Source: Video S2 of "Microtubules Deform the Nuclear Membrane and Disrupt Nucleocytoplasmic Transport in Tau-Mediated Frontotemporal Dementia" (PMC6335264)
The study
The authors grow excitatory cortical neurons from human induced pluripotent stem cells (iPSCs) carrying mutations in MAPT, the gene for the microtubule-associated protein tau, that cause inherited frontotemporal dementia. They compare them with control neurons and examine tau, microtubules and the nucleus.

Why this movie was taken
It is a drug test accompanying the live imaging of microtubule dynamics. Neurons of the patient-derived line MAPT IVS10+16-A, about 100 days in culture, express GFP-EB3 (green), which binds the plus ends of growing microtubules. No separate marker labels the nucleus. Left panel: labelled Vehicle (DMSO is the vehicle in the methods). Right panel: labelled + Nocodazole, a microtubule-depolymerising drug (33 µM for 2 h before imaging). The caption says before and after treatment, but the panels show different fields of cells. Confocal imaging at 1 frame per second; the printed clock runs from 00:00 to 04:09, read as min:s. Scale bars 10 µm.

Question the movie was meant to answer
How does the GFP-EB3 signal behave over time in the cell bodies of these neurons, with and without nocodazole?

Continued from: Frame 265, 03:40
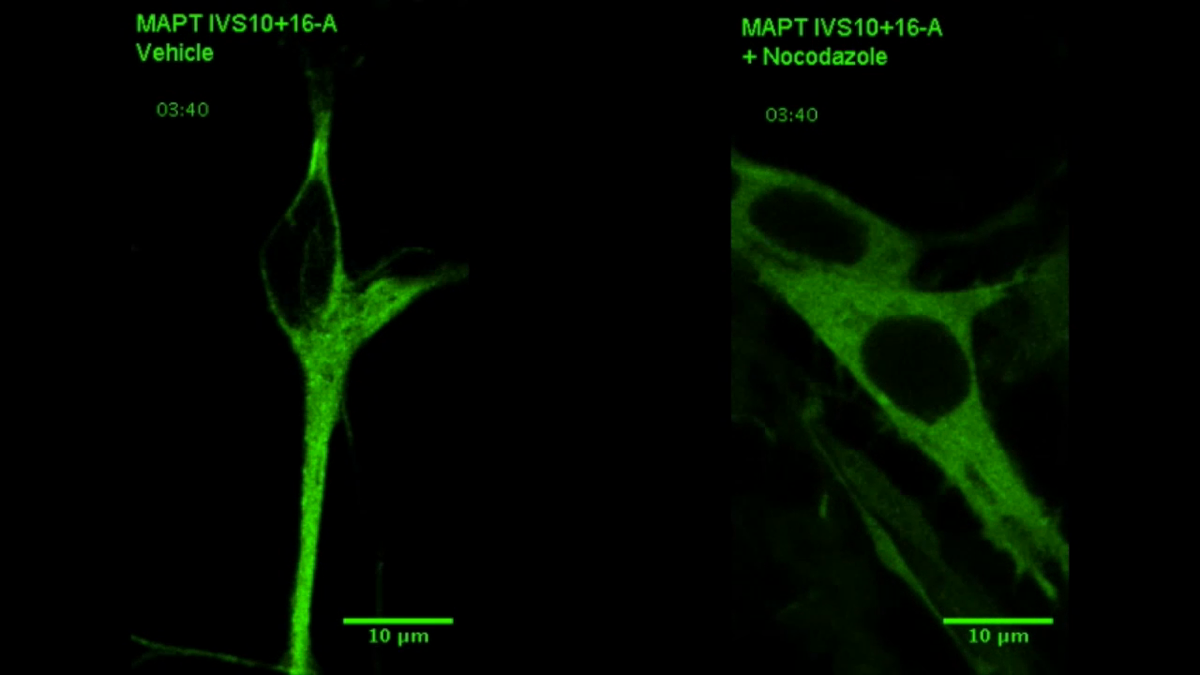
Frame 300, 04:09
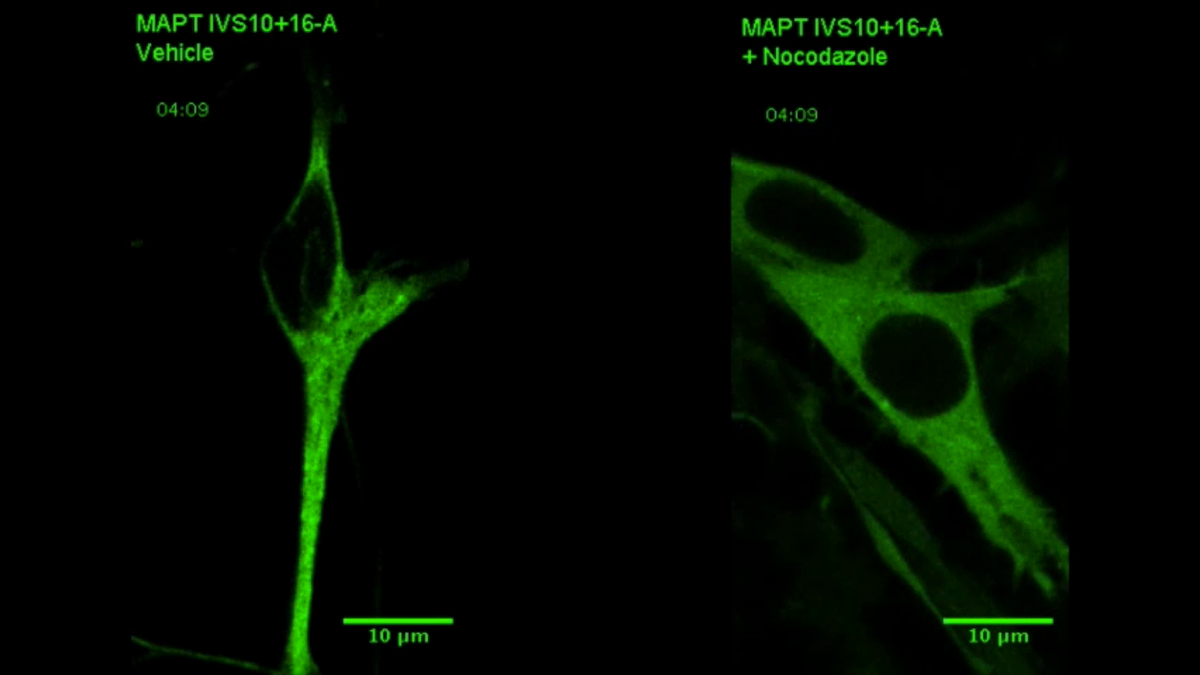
The vehicle neuron loses the bright GFP-EB3 streak above its nuclear tip: it shortens after 03:45 and gives way by 04:09 to dimmer strands diverging around the tip. Growing ends there probably became fewer while the bundle stayed, though a focus shift could contribute. Elsewhere growth continues, with comets still moving away from the cell body in the thick process. The side branch's arched filament falls back toward the branch by 03:55, and its edge frays into several fine filaments as GFP-EB3 becomes coarser around dark, organelle-sized gaps.

The lengthwise line and notch have now lasted four minutes while comets ran past them within seconds to tens of seconds. The second arm of the loop has grown brighter, and the haze inside the nucleus still steps up at the line. This supports lasting envelope folds lined by dynamic microtubules. Without an envelope marker or optical sections, a bundle over or under the nucleus remains possible.

The nocodazole-treated cells keep diffuse GFP-EB3. The small spot beside the larger nucleus persists with little further movement, and that nucleus rounds up again, losing its angular corner. The contrast fits folds that need microtubules, but different cells cannot show one nucleus being restored.

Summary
GFP-EB3 binds growing microtubule plus ends and falls off as the lattice matures, so its pattern reports where assembly is active. In the vehicle-treated MAPT IVS10+16 neuron, comets travel at about 0.09 µm/s, mostly away from the cell body in the thick process and the neck. In the thin cytoplasm around the presumed nucleus they run both ways: toward the neck (00:03–00:18, 02:51–03:08) and toward the base of the cell body (00:40, 01:35–01:58). One spot on a line inside the nuclear outline creeps about 0.5 µm, stalls and vanishes (01:14–01:33). A dash climbing the rim becomes a streak in the neck (03:24–03:45). The line and the notch persist to 04:09. Lasting envelope folds lined by dynamic microtubules would explain this pairing of stable shape with moving EB3.

In nocodazole, which blocks tubulin assembly, GFP-EB3 stays diffuse without clear comets, and the presumed nuclei stay unfolded, apart from a blunt corner on the larger one near 00:00 and 03:40. Cell margins still remodel, probably through actin.

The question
The movie answers this largely, for one vehicle neuron. Without nocodazole, single comets can be followed in the processes, the neck and the rim beside the nucleus (00:03, 00:40, 01:50, 03:00). Their speed is below the 0.2 µm/s average reported for other iPSC-derived neurons and close to mouse cortical neurons (PMC11699562). With nocodazole the signal stays diffuse and comet-like movement is nearly absent, consistent with lost plus-end growth. Faint comets could be missed against the diffuse signal of these broader cells.

Lasting lines at 00:00, 02:05, 03:08 and 04:09 fit microtubules in nuclear folds, and the haze that steps up at the line favours a fold border, but a bundle above or below the nucleus remains possible. In a companion clip, the one non-demented control neuron shows a dark elliptical nucleus without such lines. Later work from the same group describes nocodazole restoring nuclear shape in FTD-MAPT neurons (PMC13426208). Here the treated cells are different and already exposed for two hours, so no nucleus is seen recovering.

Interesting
The nuclear tip moves about 1.6 µm sideways and the upper neck up to 3 µm, while the lower nucleus stays nearly fixed. Most of the tip's movement falls between 01:00 and 01:40, but the loop's second arm brightens only after about 03:20, so bending did not obviously deepen the fold at once. The movement is fairly certain, any link is a guess. Test: image a lamin marker in 3D while adding nocodazole or blebbistatin to the same cell.

The spot on the nuclear line moves at roughly a third of the usual comet speed before it stalls and disappears (01:14–01:33). A plus end may be slowed by the envelope in a narrow fold, though growth along the optical axis could mimic this. Confidence is low to moderate. Test: fast volumetric imaging of EB3 with envelope and tubulin markers.

A small spot beside the larger nocodazole-treated nucleus is present from about 02:20 and creeps roughly 1 µm by 04:00, slower than any clear comet. It could be a centrosome, drug-resistant microtubule stubs or a reporter aggregate. Its presence is fairly certain, its identity is unknown. Test: stain for pericentrin and acetylated tubulin, then wash out the drug and look for regrowth there.

